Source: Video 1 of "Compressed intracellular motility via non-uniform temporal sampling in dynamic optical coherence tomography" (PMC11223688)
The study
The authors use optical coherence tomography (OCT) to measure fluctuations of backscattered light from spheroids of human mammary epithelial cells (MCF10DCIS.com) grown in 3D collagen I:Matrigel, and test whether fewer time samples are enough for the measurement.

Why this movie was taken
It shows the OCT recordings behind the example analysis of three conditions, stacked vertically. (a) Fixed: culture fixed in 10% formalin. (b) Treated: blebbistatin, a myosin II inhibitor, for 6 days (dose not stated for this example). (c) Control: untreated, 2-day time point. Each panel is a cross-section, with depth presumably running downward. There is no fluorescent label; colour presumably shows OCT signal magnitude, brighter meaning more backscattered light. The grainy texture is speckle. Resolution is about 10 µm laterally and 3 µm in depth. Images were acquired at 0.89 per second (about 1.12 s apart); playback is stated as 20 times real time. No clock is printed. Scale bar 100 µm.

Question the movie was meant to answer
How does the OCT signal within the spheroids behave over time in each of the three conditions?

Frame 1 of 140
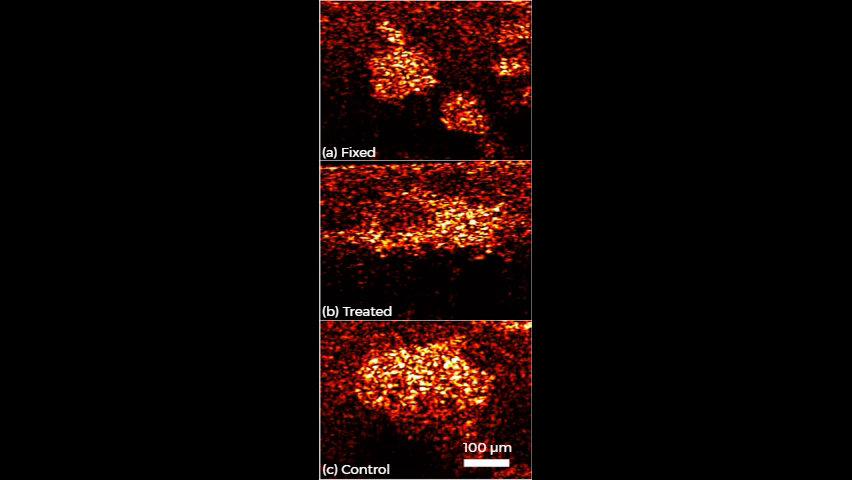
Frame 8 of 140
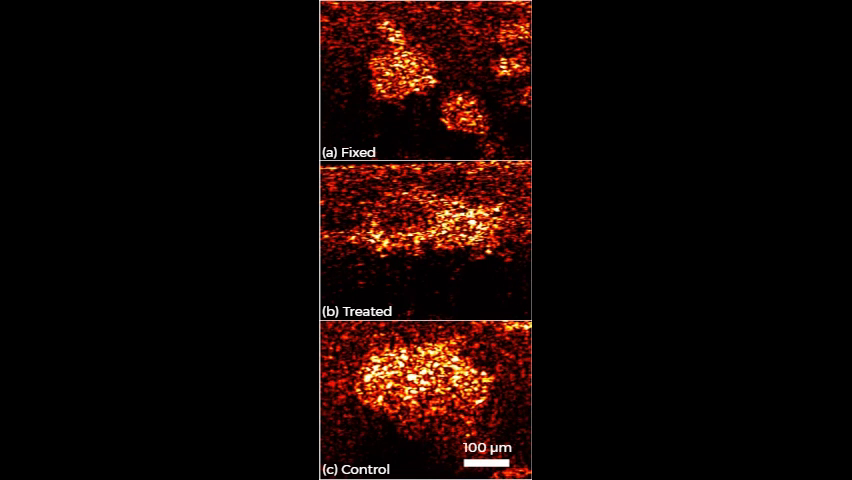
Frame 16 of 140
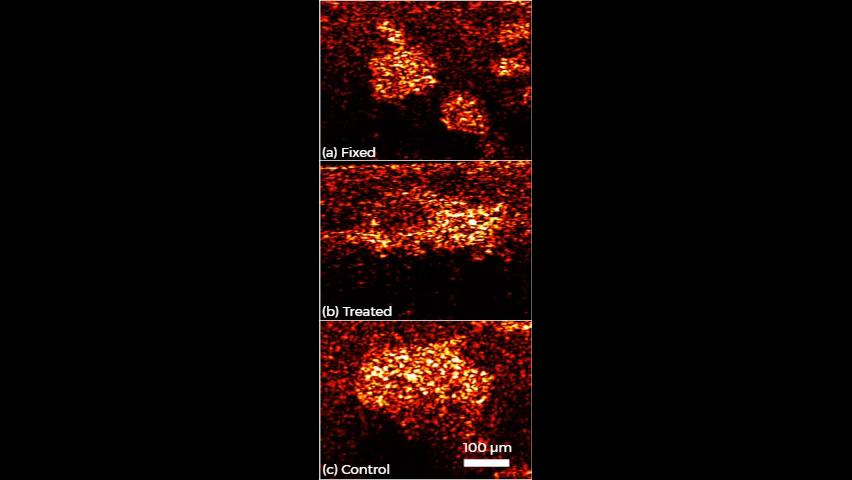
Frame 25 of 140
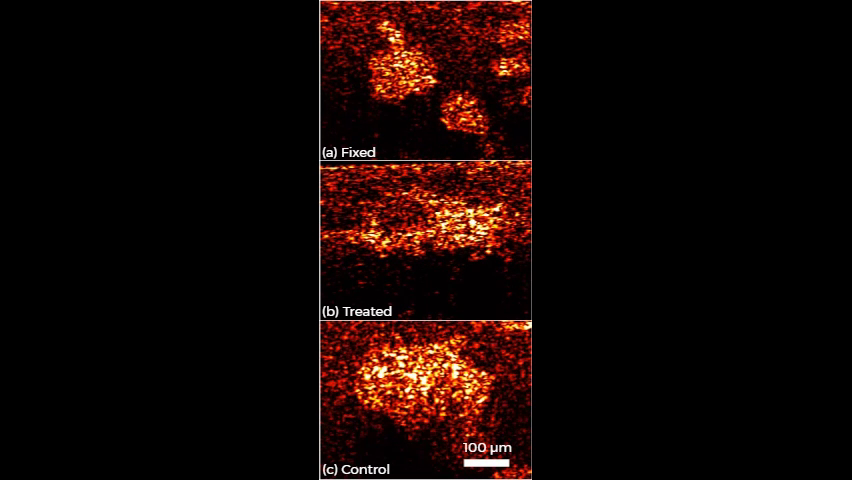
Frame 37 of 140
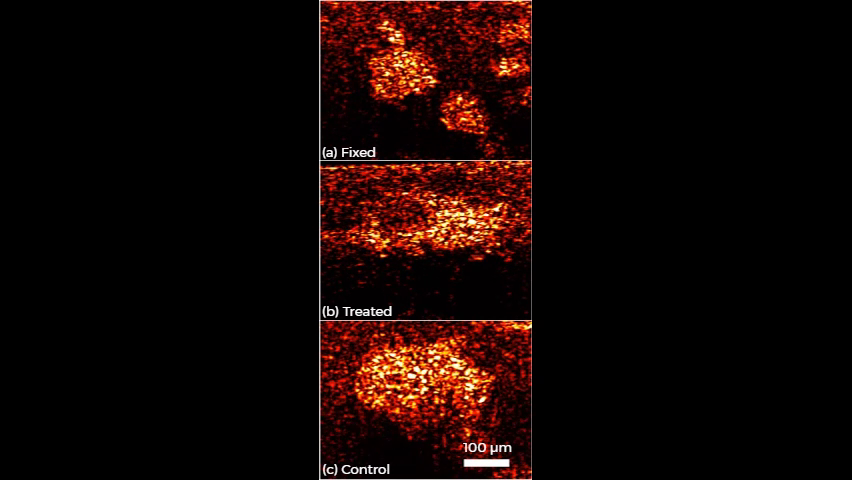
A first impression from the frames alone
Treated cells may differ in how much of the signal moves, not in how fast the moving part forgets. Treated grains turn over around a more persistent background. My earlier measurements gave a pattern correlation near 45 s of about 0.58 treated and 0.30 control, while the fluctuating parts lost memory at similar rates. If real, myosin II inhibition or the six-day culture would leave organelle speed nearly unchanged but enlarge the static share, for example matrix, arrested cells or tethered cytoplasm. A uniform slowing of motion would instead stretch the decay. One example per condition, culture age and shape confound the cause, and the 1.12 s sampling may hide a rate difference.

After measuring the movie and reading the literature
Blebbistatin-treated cells flicker less; tempo is unresolved
In one drug-treated and one untreated breast-cell cluster, the treated one keeps more of its light-scattering pattern over a minute and a half. The movie cannot say whether fewer particles move, all move less far, or some move more slowly.

Living cells jostle their contents, and that jostling rewrites the speckle in an OCT image. The first reader proposed that blebbistatin leaves the tempo of this rewriting alone and enlarges the part that never changes. Everything here rests on one treated mass and one control spheroid. The tests that would settle it (phase-resolved data, age-matched vehicle, replicates, longer recording) cannot be run on this movie.

The persistence difference is real in this pair. After removing 41 repeated frames, pattern correlation at 45 s is 0.60 treated, 0.30 control and 0.92 fixed. Both time halves agree for the live panels, and gel stays near or above 0.85. Of 8 control tiles, 7 fall below all 5 treated tiles.

The tempo match is weaker. Pooled, the fluctuating part falls to 1/e in 9.1 s control and 9.8 s treated. But 3 of 5 treated tiles are slower than every control tile. The estimator is also blunt: the fixed spheroid gives 6.3 s, and tenfold slowing only about doubles the value. The source's own curves, as I digitised them, half-decay at 7.9 s and 5.8 s.

I then asked which change of the control curve yields the treated one. Pooled, an added static field of 0.57 fits well (rms 0.0046) and stretching time fits worse (0.0122, 11-fold), losing in 52 of 60 bootstraps. Against this, stretching wins over static in 2 of 5 tiles, or 3 of 5 if noise is as low as in the fixed sample. I therefore hold 'mainly depth, not one uniform slowing' at about 60%, for this pair only.

Even if depth is right, a static share does not follow. Raising the control curve to the power 0.35 fits as well (0.0035). For Gaussian motion, that means every scatterer moves about 0.6 times as far. Published tracking, where blebbistatin cut vesicle diffusivity 10-40 fold, points that way. Seen: shallower decay. Untested: immobile material, smaller movements, patchy slowing, and whether the drug is the cause; gel in the thin treated outline may add persistence.

The core contrast is in the source: Fig. 1b plots it and the text says 'fewer and/or slower motile scatterers'. Table S2 shows untreated motility amplitude flat to day 6 while treated falls, weakening culture age as a cause of lower amplitude, but gives no tempo. Fig. S1 shows the amplitude measure itself depends on memory time.

Decisive test: complex autocorrelations over ten minutes in age-matched spheroids. A static share leaves a plateau; smaller excursions scale the logarithm of the curve at every lag.

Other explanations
Physical readings as shares of 100%: smaller excursions of all scatterers 35, extra immobile share 25, mixed or subset slowing 30, uniform slowing 10.
1. Smaller excursions. For: pooled fit as good as static addition (static beats it in 42% of bootstraps); vesicle diffusivity falls 10-40 fold in blebbistatin. Against: predicts 1/e 10.7-10.8 s, above the pooled 9.8 but inside its interval.
2. Extra immobile share, the first reader's reading. For: pooled fit; predicted 1/e 9.8-10.1 s. Against: no plateau by 88 s, sliding share, best-fit share 0.23-0.61 across 5 tiles.
3. A subset slowed, or patchy slowing. For: still decaying at 88 s; 3 of 5 tiles slower than all control tiles. Against: 2 of 5 are not.
4. Uniform slowing. For: the source allows 'slower'; wins in 2 or 3 of 5 tiles. Against: fitted factor varies from 2.8 to 11 between tiles; pooled time ratio at equal correlation drifts from 2.8 to about 8; pooled fit.
NON-DRUG CAUSES. 5. Gel within the thin treated outline: gel correlation 0.85-0.93; could contribute, though persistence fills the interior map. The thin left arm, with more gel, is more persistent still, 0.77 near 45 s, as this rival predicts.
6. Culture age: untreated M flat, 0.289 before and 0.292 at 6 days, while 50 µM falls 0.275 to 0.212. Unlikely for amplitude, untested for tempo.
7. Example choice: control M 0.34 against group means of 0.279-0.292; overstates the gap.
8. Drift, saturation, grey scale, repeats: checked, do not create the persistence gap.

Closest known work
Nearest: PMC11223688 (source, opened): same recordings, smaller decay and larger stationary share plotted and described. What is left as new is only my model comparison, on one pair and not decisive.
PMC6125338 (passages opened): blebbistatin cuts fibroblast vesicle diffusivity 10-40 fold; same drug, tracked vesicles in 2D; argues against unchanged organelle movement.
PMC8508806 (passages): blebbistatin lowers dynamics and raises stability of organelle features in T cells, explained by confined anticorrelated motion; not OCT.
PMC8363479 (passages): bladder OCT separates decorrelation time and fluctuation amplitude with mean removal; no myosin drug.
PMC10505213 (passages): OCT of drugged tumour spheroids with separate magnitude and decay-speed measures; other drugs.
Not opened, leads only: the source's reference 19 (full blebbistatin data set; I recall it giving an amplitude and a spectral slope, which may already answer this) and Leroux et al. 2016 on actomyosin hindering organelle transport (seen in a reference list). Searches in checks returned neither.

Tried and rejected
Counting file frames as acquisitions: 41 repeats. A static share from one exponential fit: slides with the window. Stretched-exponential fits to the treated curve: static share ran to near 0 with the time constant at its limit. Similar mean-removed decay as proof of similar speed: the window compresses it and even the fixed spheroid gives 6.3 s. My first draft's 80% for depth over uniform slowing: lowered to 60% after the tile test split 3 to 2 and reversed to 2 to 3 at the lower noise level.

